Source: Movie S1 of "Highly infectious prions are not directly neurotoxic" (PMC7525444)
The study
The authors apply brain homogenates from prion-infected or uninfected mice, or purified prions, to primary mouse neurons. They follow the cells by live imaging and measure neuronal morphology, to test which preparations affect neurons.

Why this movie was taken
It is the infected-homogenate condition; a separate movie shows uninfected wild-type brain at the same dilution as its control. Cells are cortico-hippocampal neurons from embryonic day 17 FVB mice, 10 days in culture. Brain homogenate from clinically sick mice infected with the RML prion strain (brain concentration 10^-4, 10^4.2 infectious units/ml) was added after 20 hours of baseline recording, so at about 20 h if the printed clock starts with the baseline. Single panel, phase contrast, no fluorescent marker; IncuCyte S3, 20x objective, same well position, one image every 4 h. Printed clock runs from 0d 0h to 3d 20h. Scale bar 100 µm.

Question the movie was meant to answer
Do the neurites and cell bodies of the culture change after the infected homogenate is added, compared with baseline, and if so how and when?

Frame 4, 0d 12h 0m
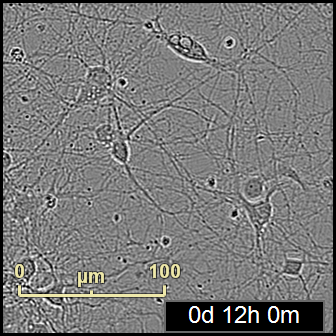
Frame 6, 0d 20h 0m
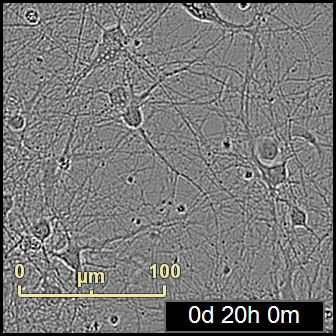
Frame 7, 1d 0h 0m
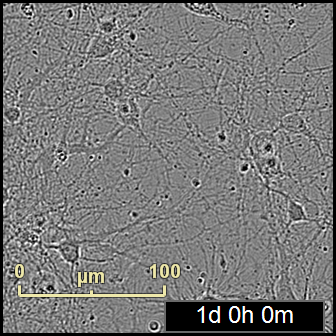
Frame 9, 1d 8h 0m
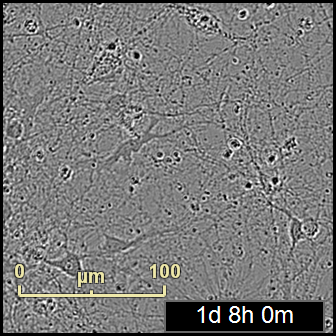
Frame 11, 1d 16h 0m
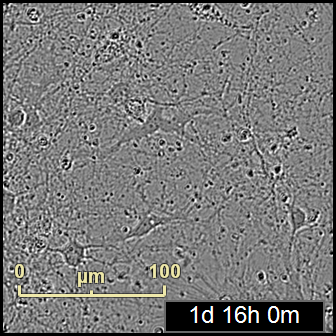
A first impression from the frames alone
Somata fail first, and the fine mat breaks into dots hours later. Seen: at frame 7 the multipolar neuron, upper neuron and pair have already lost smooth outlines, while many thin lines of the mat are still continuous. The mat turns clearly dotted over frames 8-9 and compact debris rises then. Established: severed axons, or axons cut off from soma supply, stay intact for a lag of hours and then fragment through the SARM1/NMNAT2 programme. Inference: infected homogenate may strike soma and proximal dendrites, with much of the mat dying secondarily rather than by direct membrane attack along every neurite. The notes stress neurites failing before some somata, so the order may differ between local dendrites and the distant mat.

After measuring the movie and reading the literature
Cell bodies and most nearby fibres fail together
In one movie, three sites of nerve cell bodies and most of the nearby fine fibres lost their structure within the same 4-hour interval after infected brain extract was added, and dark dots built up over the following hours, so the movie does not show that cell bodies fail first.

What is missing comes first: one infected-homogenate movie exists, sampled every 4 h without markers. Whether somata or neurites fail first inside the 20-24 h interval, and by what mechanism, cannot be tested here.

Neurons given infected homogenate at about 20 h change abruptly between the 20 h and 24 h frames. All 3 named soma sites lose their smooth outlines. The first reader says the fine mat outlasts them and breaks into dots hours later.

The description is half right. Dots do come later: in 67 soma-free tiles only 37% (18-59%) of the rise is done by frame 7. Some thin lines remain at frame 7. But most of the mat does not wait. After alignment, mean line coherence fell from 0.369 to 0.274 between frames 6 and 7 and then to about 0.26, so 86% (73-101%) of the loss falls in the interval in which somata failed. Of 49 tiles that clearly lost coherence, 38 were at least half done by frame 7. Loss did not vary with distance from the named somata (rho 0.03, p 0.77).

Several measurements go the other way. Eleven of 49 tiles lost most coherence after frame 7, and tile noise is large. Three peripheral regions were only 50-65% done. The pair was 87% dotted at frame 7 while the mat centre was 9%. The other two soma sites turned dotted only at frame 8, like the mat. A partly later, secondary component is therefore not excluded.

Simple defocus is unlikely, since blur raises coherence. None of S2-S6 shows the collapse, though S4 drifts down by 0.038 and dots rise somewhat in S3 and S6.

The best explanation is acute whole-neuron toxicity in this field, with contour loss in soma sites and most of the mat in one interval, then dots (about 0.65). That the dots are beaded neurites is inference. Soma-first damage remains possible (about 0.2): somatodendritic kainate beads distal axons within 1 h. SARM1 is untested here; SARM1-null infected mice had similar pathology and faster disease. Amyloid-beta on somata, not axons, degenerates axons before somatic change, so compartment experiments are needed.

The paper already reports acute neurite retraction and cell body loss for this movie and plots length and fragmentation; Figs S1-S3 add no ordering. What is left is a detail of timing in one field. Interest is low.

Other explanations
1. Somata or proximal dendrites first, axons secondarily. For: 11 of 49 tiles lag; thin lines at frame 7; pair dotted before the mat; somatodendritic kainate beads distal axons by 1 h and fragments them by 16 h (PMC3893530), which fits inside the sampling gap. Against: no distance gradient; most mat loss is in the soma interval. About 0.2. SARM1 is untested here; SARM1-null mice infected with RML had similar pathology and faster disease (PMC9067904).
2. Neurites first. For: the multipolar neuron's long neurites are already gone at frame 7. Against: no frame shows neurite loss with intact named somata. About 0.08.
3. Dots mainly settled homogenate, debris or mobile cells. For: no marker; dots also rise in S3 and S6. Against: normal homogenate at the same dilution (S2) has post mean 192, against 493 in S1. About 0.05 as main cause.
4. Simple defocus or drift. Against: blur raises the metric; frames aligned. About 0.02.

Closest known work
Nearest: PMC7525444 (opened), the same movie: acute retraction, fragmentation and cell body loss. Left as new: only that, in one field, coherence loss precedes most dots and falls in the soma interval; a detail of timing.
PMC3893530 (opened, passages): somatodendritic kainate; axon and dendrite beading by 1 h, axon fragmentation by 16 h. Same bead-then-fragment course; different insult, separated compartments.
PMC4193981 (opened, passages): amyloid-beta on somata, not axons, triggers axon degeneration before somatic abnormality; the compartment test proposed, for another protein, with the opposite visible order.
PMC4881977 (opened, passages): RML homogenate, spine loss at 24 h with microtubules intact; milder.
PMC9067904 (opened, passages): SARM1-null mice, chronic RML infection in vivo.
PMC6282003, PMC4524729, PMC5737884: titles and openings only.

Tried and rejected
Soma-to-mat lag by region: not resolved. Tile count of lag: 38 of 49 losing tiles at least half done by frame 7, 11 not. Distance gradient: none. Overlay contamination: all 67 tiles are overlay-free in frames 4-10. Defocus: blur test goes the other way. Skeleton and long-segment length: insensitive to the visible collapse. Tile correlation between frames: falls in soma and mat together at frame 7, too noisy to order. Other movies: collapse absent, order not testable.

